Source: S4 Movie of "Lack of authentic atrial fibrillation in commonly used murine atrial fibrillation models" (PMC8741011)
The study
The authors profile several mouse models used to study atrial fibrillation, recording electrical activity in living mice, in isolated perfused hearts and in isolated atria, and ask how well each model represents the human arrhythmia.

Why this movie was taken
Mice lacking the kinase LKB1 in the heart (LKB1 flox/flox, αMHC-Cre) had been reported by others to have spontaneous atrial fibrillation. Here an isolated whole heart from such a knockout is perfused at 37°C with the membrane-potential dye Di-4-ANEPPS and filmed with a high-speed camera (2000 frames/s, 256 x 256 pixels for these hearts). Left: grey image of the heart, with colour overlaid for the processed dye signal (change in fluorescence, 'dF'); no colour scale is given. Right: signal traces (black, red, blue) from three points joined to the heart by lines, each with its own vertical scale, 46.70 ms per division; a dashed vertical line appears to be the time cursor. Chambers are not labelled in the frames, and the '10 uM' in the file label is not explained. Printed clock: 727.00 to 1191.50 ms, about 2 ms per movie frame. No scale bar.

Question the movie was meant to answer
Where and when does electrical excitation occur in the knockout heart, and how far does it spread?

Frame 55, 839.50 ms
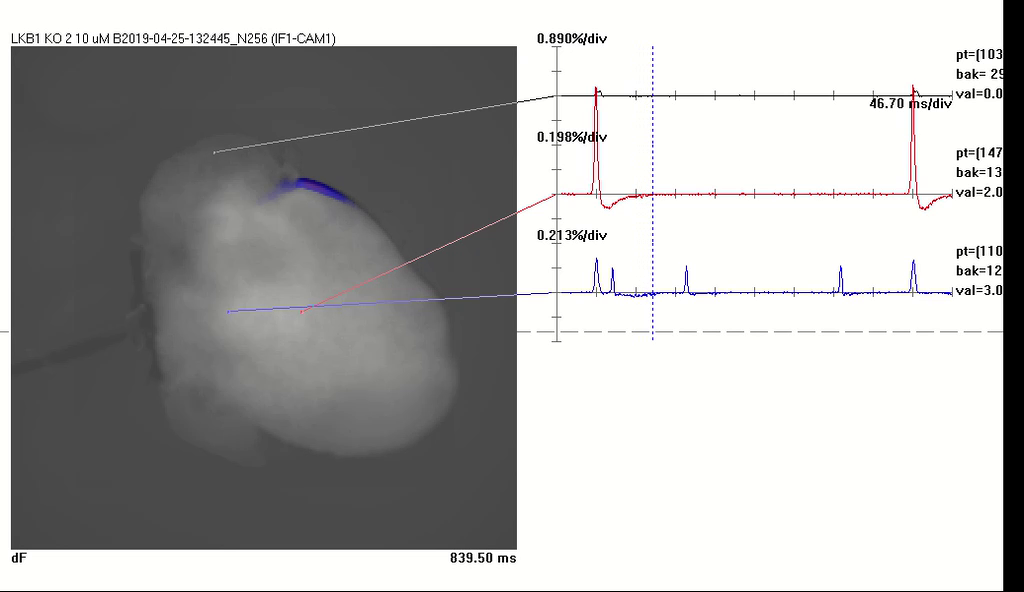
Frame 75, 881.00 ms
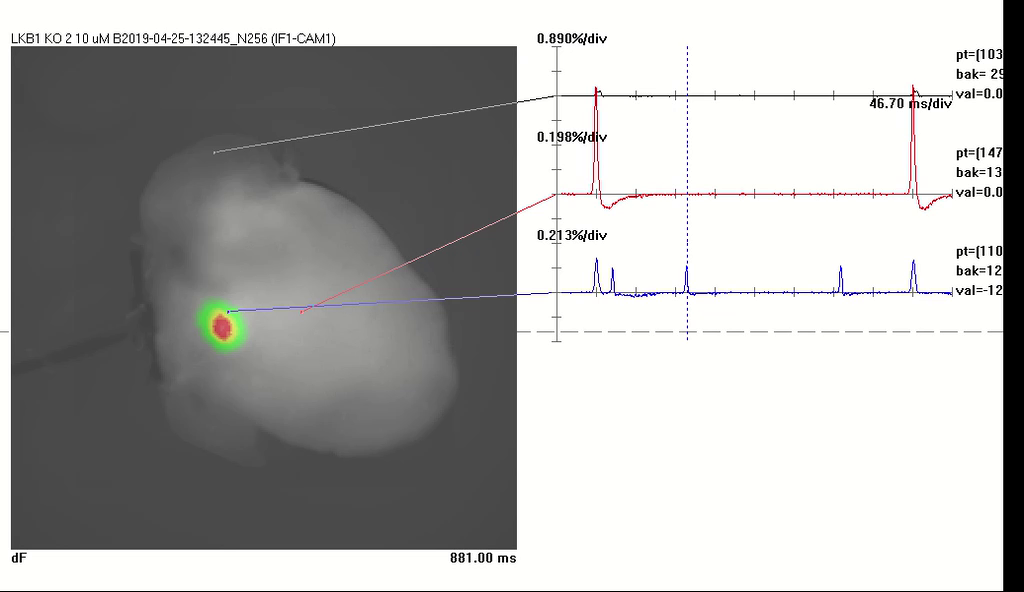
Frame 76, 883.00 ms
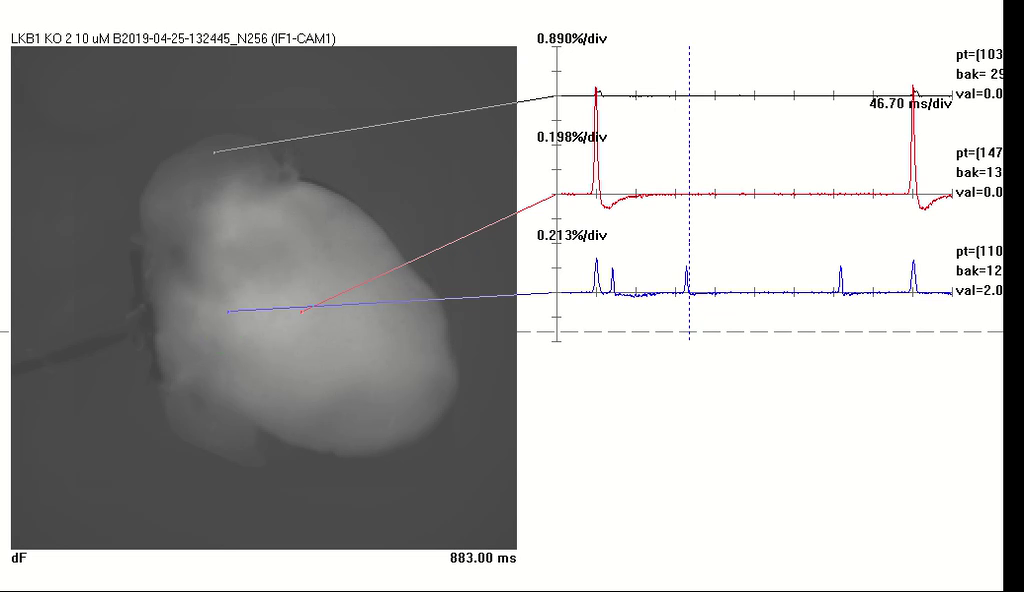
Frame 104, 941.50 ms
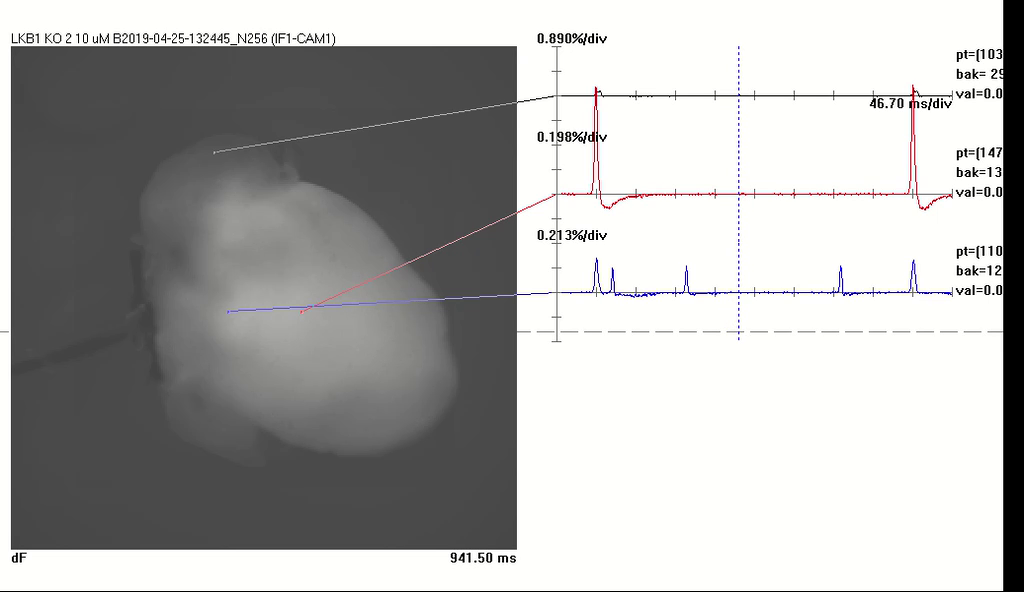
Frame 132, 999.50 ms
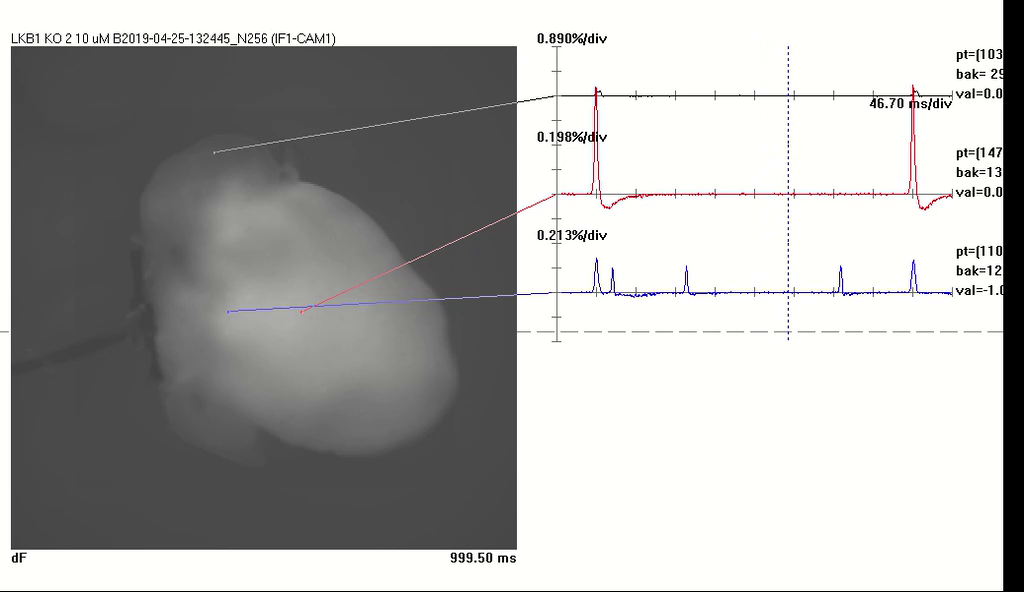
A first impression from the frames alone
A fixed focus fires three times on its own, and its excitation never enters the adjacent ventricle. Seen: compact activation spots at 791.5-793.5, 877-881 and 1060-1064.5 ms in one small region. The mid-ventricular and upper-lobe traces stay flat each time. The third firing comes nearly 290 ms after a ventricular beat, yet the ventricle later activates completely within about 4 ms. Neither refractoriness nor an inability of ventricular muscle to conduct explains the block. Inference: the cells are either atrial muscle insulated by the fibrous ring, or an island of poorly coupled cells. A fixed source differs from the wandering re-entry usually pictured in fibrillation.

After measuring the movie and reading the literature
Isolated pacemaker spot in a silent atrium
In one mouse heart lacking LKB1, a small patch near the top of the heart fired three times without visibly exciting the rest of the heart, and the source paper already shows this in a figure and attributes it to sinus-node-area activity in atria that no longer conduct.

The tests that would settle the cause could not be run here: no atrial electrogram, marker staining, pacing at the spot or raw signal is available. What follows is from rendered movies.

In one heart lacking LKB1, a small patch near the base lights up three times between two full ventricular beats, at 791.5-793.5, 877-881 and 1060-1064.5 ms. In frames 36-199 its window is otherwise at background. In 3 of 3 firings the mid-ventricular and upper-lobe traces stay flat. The observation is real, within the limits of smoothing and a display threshold: a halo around the spot means weak spread is not excluded.

Two parts of the reading need correction. 'Fixed' is too strong: in 1 of 3 firings the centre clearly moves, about 31 display pixels in 4 ms. And failure to enter the ventricle is not surprising if the patch is atrial, because the fibrous ring normally insulates it (established knowledge). The abnormal part is that the rest of the atria stays silent.

The other movies agree but add little independence. S5 shows 4 firings, apparently in the same heart, filmed 3 min 40 s later. In mounted knockout atria (S7), 3 of 3 activations stay near the sinus node. Two controls, one beat each, show waves spreading through the atria.

Some measurements cut the other way. Firing is irregular in the whole heart but nearly regular in S7, from two intervals. In S8 the paced appendage side does activate, so 'silent' is not 'inexcitable'. S7 has a second small active strip. S5 patch-to-ventricle delays are 110, 113 and 139 ms; 67% of random alignments are as tight, but with three pairs the test can hardly exclude coupling. In the published in vivo trace the delay appears to shrink and reverse (by eye), which favours independence.

The paper reports the finding. Figure 5B appears to be this recording, at 879.50 ms, with flat RA and LA traces. The text describes independent sites near the septum in 6 of 7 hearts that do not propagate, places them in the sinus-node area, links the failure to low SCN5a and CX40, and concludes atrial standstill with an escape rhythm rather than fibrillation. Sinus exit block with impaired sodium current is also a known kind of event.

Left unreported is only the movement inside the patch: one clear case here and two coarse ones in S5. That is a weak lead, and the deposited raw recordings would be the test.

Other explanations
(1) Visible part of a wider atrial wave, out of view or below threshold: about 8%. For: single view, smoothing, threshold, halo. Against: flat RA and LA traces, local activation in S7. (2) Junctional focus at the atrioventricular ring: about 7%. For: position beside the ventricle; no markers. Against: authors' label and S7. (3) Isolated ventricular island: about 3%. For: the trace point also records the ventricular beat. Against: basal position near the RA; that peak may be optical spill. (4) Artefact: about 2%. Against: same place 3 of 3 times, few-millisecond events, and the same kind of spikes in a second view.
Delayed drive of the ventricle is a separate open question. S5 patch-to-ventricle times are 110, 113 and 139 ms; 67% of random alignments are as tight. With 3 pairs this test has little power, so it neither supports nor excludes coupling. In S4 the times do not repeat S5: firing 3 precedes the ventricle by about 83 ms, firing 2 by about 264 ms.

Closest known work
Nearest: PMC8741011, the source paper (opened): same recording, same finding, same conclusion, with a more specific site (sinus-node area). Nothing of the main claim is left as new; only the within-firing movement is unreported. PMC9089788 (opened at passages): atrial AMPK loss, downstream of LKB1, with conduction delay, ectopic beats and reduced Nav1.5 and connexin; it cites Scn5a reduction after LKB1 deletion (Kim 2015, not opened); it reports fibrillation, not a trapped focus. PMC6305593 (opened at passages): computer models of a human SCN5A mutation, with possible sinus exit block; same class of mechanism, different gene and species. PMC3390692 and PMC4325882 (search abstracts only): sinoatrial dysfunction in Scn5a-deficient mice; fibrosis and sinus-node exit.

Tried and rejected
Patch firings predicting ventricular beats: no support, but only 3 pairs. Faint spread by frame differences: only a halo, inconclusive for weak spread. Spots outside the three events in frames 36-199: none. A matching trapped spot in the control: only the tail of a normal wave, one beat. Retrograde triggering by the ventricle: the ventricle-to-patch gap of about 19-23 ms at firing 1 is not repeated; S5 gaps are 124, 117, 64 and 121 ms, 3 of which are similar, so coupling is not excluded.

